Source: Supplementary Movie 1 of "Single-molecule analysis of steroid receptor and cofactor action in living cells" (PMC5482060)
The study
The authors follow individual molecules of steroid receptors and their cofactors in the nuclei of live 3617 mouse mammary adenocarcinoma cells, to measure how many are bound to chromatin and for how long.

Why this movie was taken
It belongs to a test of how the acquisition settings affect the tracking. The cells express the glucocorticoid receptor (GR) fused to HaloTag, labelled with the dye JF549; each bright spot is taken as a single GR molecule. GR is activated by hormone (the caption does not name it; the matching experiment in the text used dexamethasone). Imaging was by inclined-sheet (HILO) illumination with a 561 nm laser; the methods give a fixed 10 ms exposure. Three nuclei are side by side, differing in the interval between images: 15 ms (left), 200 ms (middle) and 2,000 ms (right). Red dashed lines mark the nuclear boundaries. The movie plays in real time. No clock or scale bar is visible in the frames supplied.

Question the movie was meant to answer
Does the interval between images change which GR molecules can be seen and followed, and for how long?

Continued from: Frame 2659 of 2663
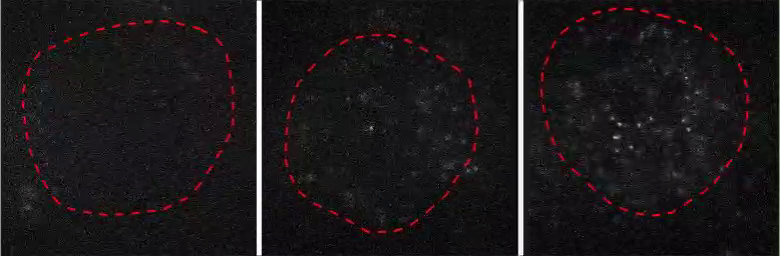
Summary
Hormone-activated GR works by repeated visits: receptors move through the nucleus, stop on chromatin, leave and are replaced. At 15 ms per movie frame, supported by updates about 2 s apart in the slowest-imaged nucleus, the movie lasts about 40 s. All three nuclei began with many single-receptor spots. In the fastest-imaged nucleus, about half of the spots had no counterpart in place 75 ms later, yet a few sites stayed lit for 10 to 15 s before being lost. Its visible spots declined from the start, to about half by 8 s and about a tenth at the end, although occasional receptors still arrived as late as about 38 s. The middle nucleus kept exchanging spots, held one upper-interior site for about 28 s, and ended with about half its spots. The slowest-imaged nucleus kept its numbers; about half of its spots recurred in place at each update, and at least five sites were lit in all 20 exposures, spanning 38 s. Any loss could be unbinding, bleaching or focus change, and any long occupancy could include replacement.

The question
Partly answered. The sampling interval changes which GR molecules can be seen. At 15 ms, abrupt arrivals and losses were resolved (frames 1251–1276 and 2531–2601), and a roaming, probably diffusing receptor could be followed (frames 2046–2201), but visible receptor fell by about a third within 340 exposures and was nearly exhausted by frame 1255. At 200 ms, turnover and stays of many seconds were visible, but shorter events fell between images. At 2,000 ms, occupancy could be followed for the whole 38 s, but exchange between images was hidden; spot numbers were unchanged after 20 exposures. The ranking fits bleaching, but not exactly: the middle nucleus lost about half its spots in 200 exposures, when the fastest-imaged one had lost about a fifth to a quarter. Focus drift or different illumination may contribute. With one nucleus per interval and video re-encoding, the movie cannot give true residence times.

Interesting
First, many sites in the slowest-imaged nucleus stay lit far longer than the averages of 0.7 and 2.3 s measured for GR in other cells (PMC3954550). About 30% of spot positions recur after 30 s, against 2 to 3% by chance. These could be very stable receptors, chromatin that GR revisits, or fluorescent material that is not GR. High confidence in recurrence, low in cause. Test with a DNA-binding mutant, unlabelled cells and two-colour labelling to detect replacement.

Second, receptors appeared in tight groups: about half a dozen in the middle nucleus (about 21.5 s) and seven in the slowest-imaged nucleus (2659). One site in the fastest-imaged nucleus was two to three times as bright as others and was lost in two stages (frames 1066–1091), as two neighbouring receptors might be. This could mean shared enhancers or hubs, or chance. Low confidence; test with clustering statistics and co-imaged enhancers or cofactors.

Third, haze just outside the fastest-imaged nucleus, on the side away from the middle nucleus, persists, losing only about a third of its brightness while nuclear spots fall about tenfold. It could be cytoplasmic GR, free dye or autofluorescence. High confidence that it persists, low about its identity; test with unlabelled and HaloTag-free cells.

